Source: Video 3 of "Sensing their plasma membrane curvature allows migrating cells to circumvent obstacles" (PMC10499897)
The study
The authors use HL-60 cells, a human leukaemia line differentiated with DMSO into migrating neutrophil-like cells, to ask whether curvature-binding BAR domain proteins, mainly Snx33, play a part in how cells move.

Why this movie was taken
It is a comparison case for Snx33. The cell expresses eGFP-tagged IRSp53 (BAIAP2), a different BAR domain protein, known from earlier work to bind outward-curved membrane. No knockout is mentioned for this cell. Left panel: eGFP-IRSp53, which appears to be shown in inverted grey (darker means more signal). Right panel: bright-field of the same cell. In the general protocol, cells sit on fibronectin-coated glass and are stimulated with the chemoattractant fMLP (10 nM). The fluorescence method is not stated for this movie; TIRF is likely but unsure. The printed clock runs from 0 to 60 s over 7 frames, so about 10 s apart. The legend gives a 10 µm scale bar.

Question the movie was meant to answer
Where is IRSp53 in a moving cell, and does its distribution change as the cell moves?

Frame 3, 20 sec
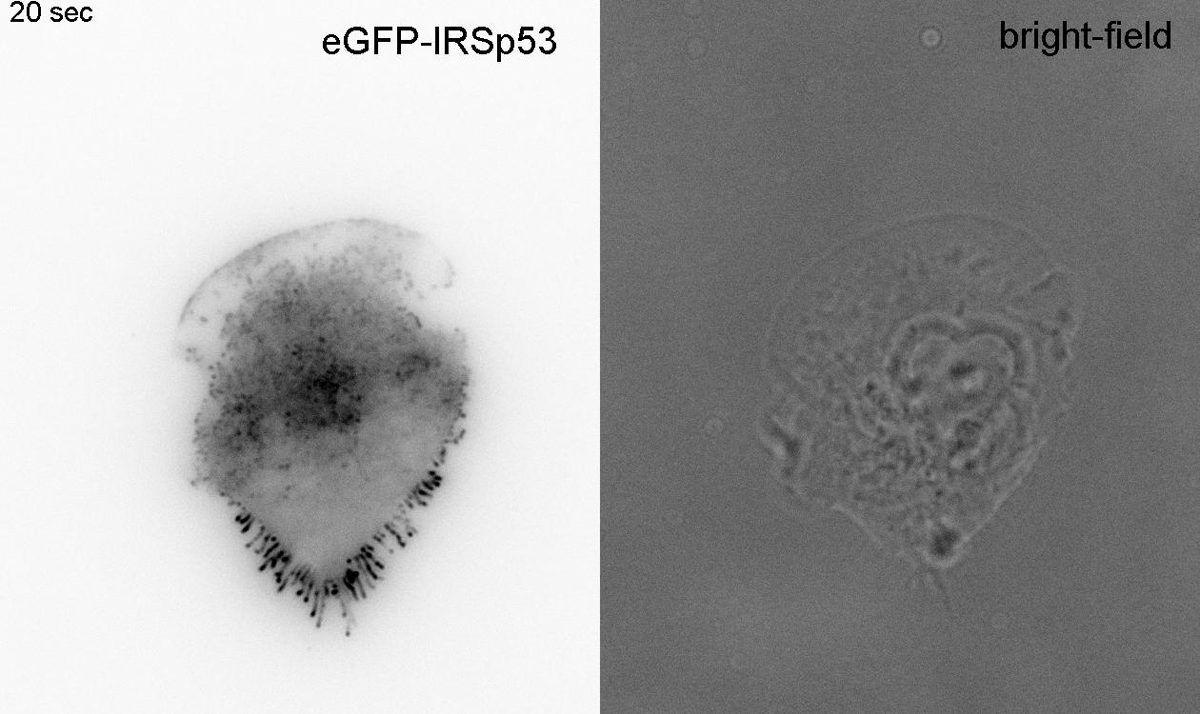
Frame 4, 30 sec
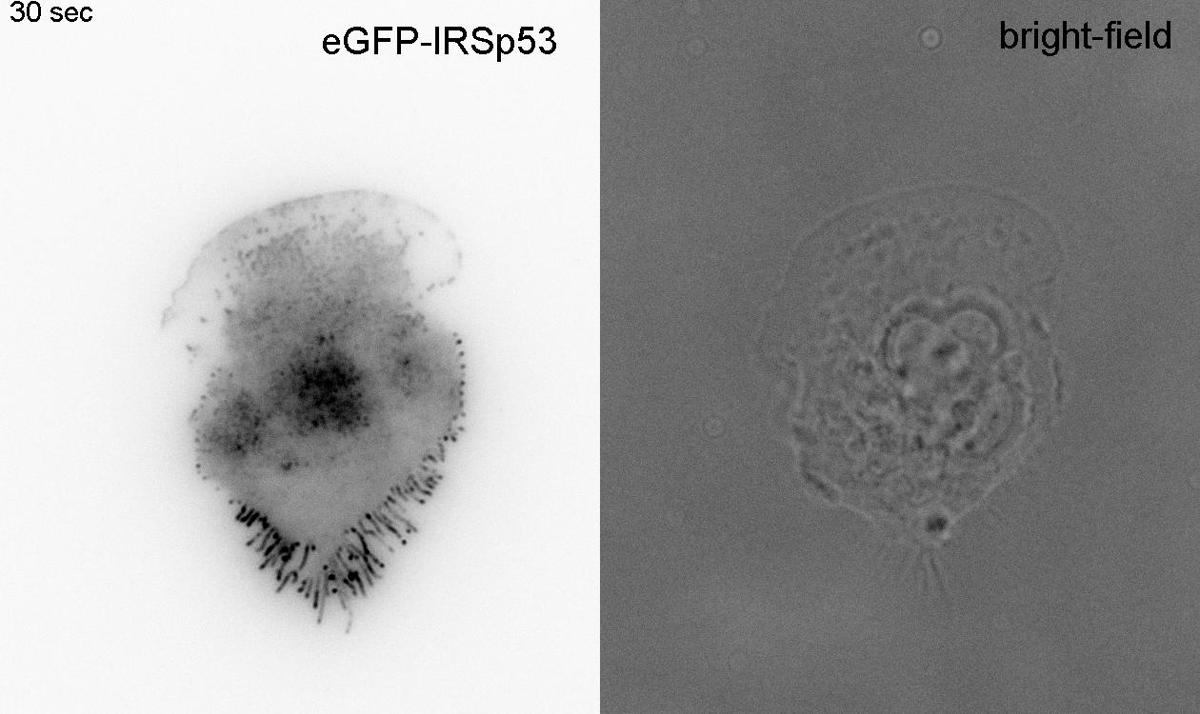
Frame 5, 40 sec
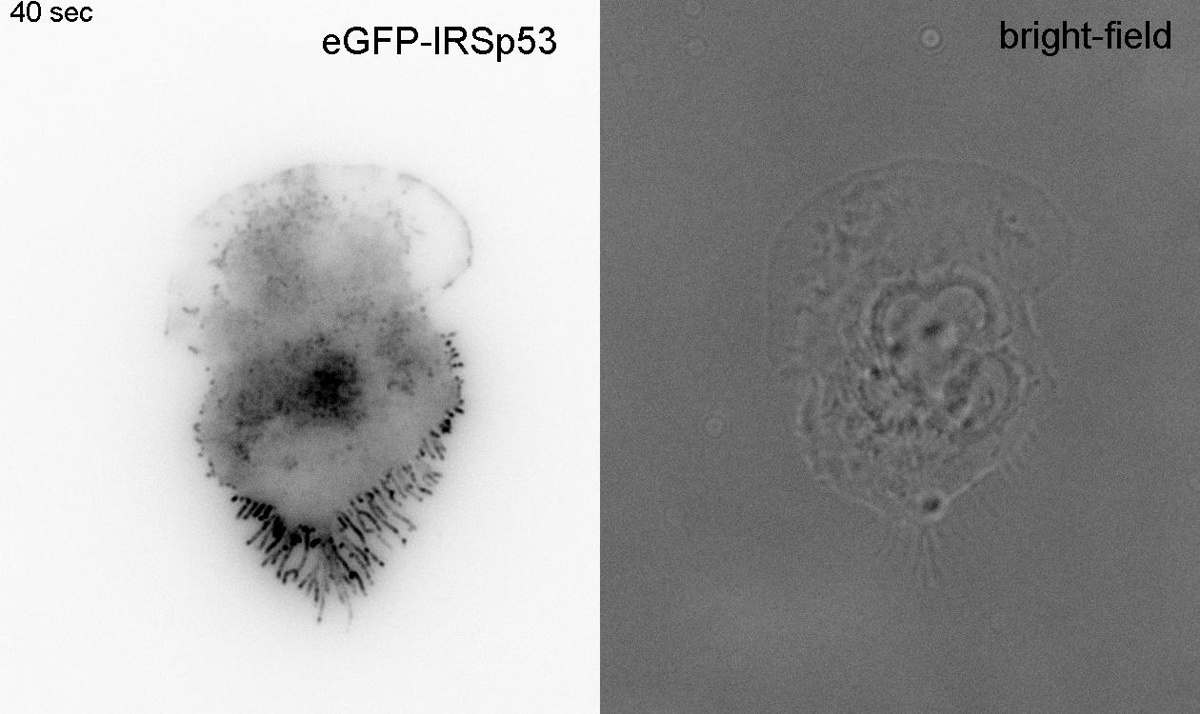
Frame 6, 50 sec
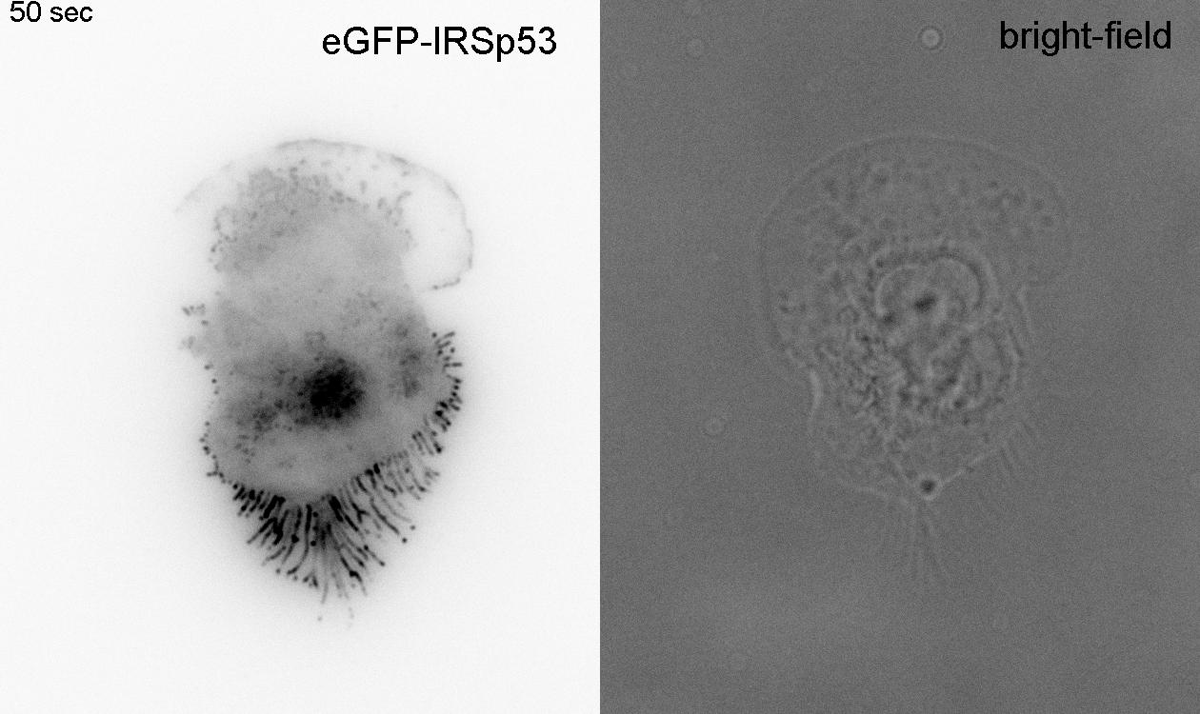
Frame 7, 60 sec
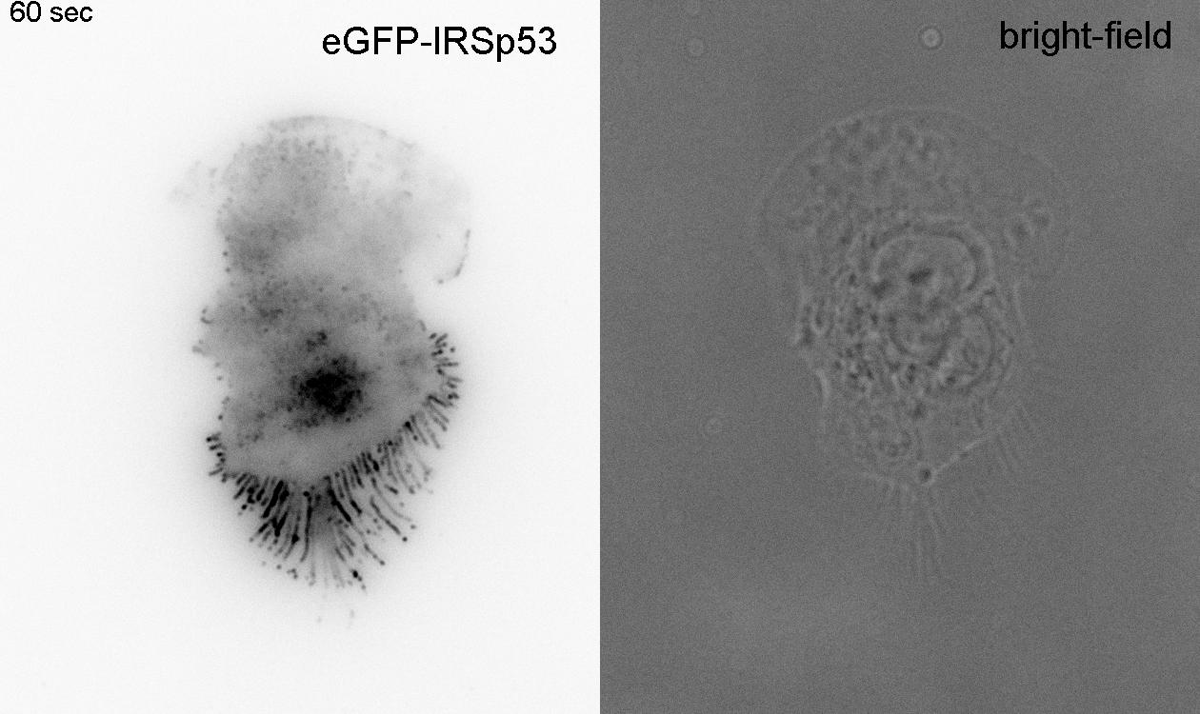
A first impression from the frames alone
The forward limit of the flank fibre array and the lobe's trailing corner both stay pinned to the glass while the front moves on. Frames: from 30 to 60 s the foremost dots or rods on this flank remain at about the same glass position, and so does the trailing end of the lobe outline, with a notch free of fibres between them. Faint dots already lie on this stretch of margin at 0-20 s. So on this flank the fibres mostly grow from an existing set of sites, without obvious addition of new sites farther forward during these 30 s. Inference: attachment sites may be laid down in bursts, for example where ruffles touch down, and only later become tubes when the margin retracts. This qualifies the simpler idea that sites are added continuously as the body passes.

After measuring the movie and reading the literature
Cell's side fibres keep a fixed front limit
In one crawling white-blood-cell-like cell, the foremost membrane fibre on the right side and the back corner of the front lobe kept the same forward position on the glass for 50 to 60 seconds while the front moved on; why the strip between them stayed bare was not tested.

The test that would settle the cause, contact or adhesion imaging at 1 s or faster, cannot be run on this movie. What follows is one flank of one cell.

A crawling cell leaves retraction fibres where its membrane stays stuck while the body pulls away. The first reader saw that the right-flank array has a fixed forward limit, that the trailing corner of the front lobe is fixed too, and that a bare notch lies between.

The positions are confirmed. The foremost dot or rod stays at y=330-336 in 7 of 7 frames and the lobe corner at about 281-288 in 6 of 6, while the front moves 141 px; drift is below about 1 px. Before 30 s the limit is made of weak dots: with strict thresholds it jumps as far back as 413. The left flank differs, its strong limit moving forward from 447 to about 320 after 30 s. Sideways, forward dots or their visible ends shift inward by about 10 px.

That later rods grow from dots seen at 0-20 s is not established. Matching exceeds chance for pooled late frames (0.75 versus 0.52, p=0.027) and for 20 to 30 s (p=0.04), but not for 0-20 s pooled against 30 s (p=0.14), and not with looser matching.

Why is the notch bare? Bright-field shows ruffles over it at 0-20 s, outside the strong fluorescent footprint, with texture 4-8 against an empty-glass maximum of 2.6, gone by 50 s. Rods lengthen on the old margin as ruffles disappear. I infer that the overhang left few attachment sites. This fits 2 of 3 boxes with early ruffle texture; the third, in the lobe, had ruffle texture and lies within the lobe outline, so it counts against a simple rule. The notch also keeps a fluorescence of 21-25 grey levels after frame 4 and had inner-edge dots in frames 3-5, so missing contact is likely, not shown. Bursts in time are untested: the flank margin predates the recording.

None of three other movies repeats the pattern by measurement. Video 4 has an early foremost fibre, then fibres farther forward; Video 1 is unclear and Video 6 not testable.

The source paper reports IRSp53 at the front and on retracting fibres only. Figs 1-3 do not show it, and Supplementary Fig. 6, which does, was not supplied. The nearest opened paper, on IRSp53 in these same cells, gives localisation without fibre-site positions in the passages read. I judge this a real, modest example of known retraction-fibre behaviour.

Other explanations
1) Attachment sites laid in bursts at ruffle touch-down (first reader), about 15%. For: two dotted margins with a gap; the lobe box had a ruffle and then shows lobe contact. Against: the flank margin predates the movie, so 0 of 1 laying events was seen; the notch ruffle did not become a fibre patch. Needed test, not possible here: birth times at 1 s or faster.
2) Steady addition of sites, with notch sites too weak or short-lived to show, about 15%. For: notch signal above background, inner-edge dots in frames 3-5, the left flank's strong limit moving forward, Video 4's later forward fibres. Against: no outer rods in the right notch to 60 s.
3) Rods are new filopodia, about 8%. For: no actin or membrane marker to separate them. Against: the body end withdraws while outer ends stay near the old margin.
4) Drift or display artefact, about 2%: drift under about 1 px, no repeated frames.

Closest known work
Nearest opened: PMC8185649 (matching passages), IRSp53 in the same dHL-60/fMLP system at lamellipodia, filopodia-like tubules and rings. Same marker and cells; those passages give no fibre-site positions over time.
PMC9786993 (opened, matching passages): retraction fibres trail behind migrating cells; integrin α5β1 on the substrate side predicts migrasome, not fibre, sites. Same idea of fixed attachment; other cells, no notch.
PMC10499897 (source, opened): localisation only.
PMC4167701 (opened, a check, but only the title block came back; abstract opening): filopodial adhesions and lamellipodial cycles in fibroblasts; a lead, not a test.
PMC3086868 (not opened; abstract opening): keratocyte adhesion and shape.
What is left as new: the measured fixed limit and bare notch on one flank of one cell.

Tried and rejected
Stage drift. Fixed-band cross-correlation: consecutive late pairs peak at zero lag or near it, but longer intervals peak at arbitrary lags because dots are regularly spaced. 2D matching at 5 px: nulls up to 0.67, not discriminating. y-only matching: significant only pooled at 2 px, a post hoc choice, and lost at 3 px. I therefore reject the statement that the early dots are shown to be the later rods. Also rejected: "ruffle overhead means no contact" as a general rule, because the lobe box contradicts it.

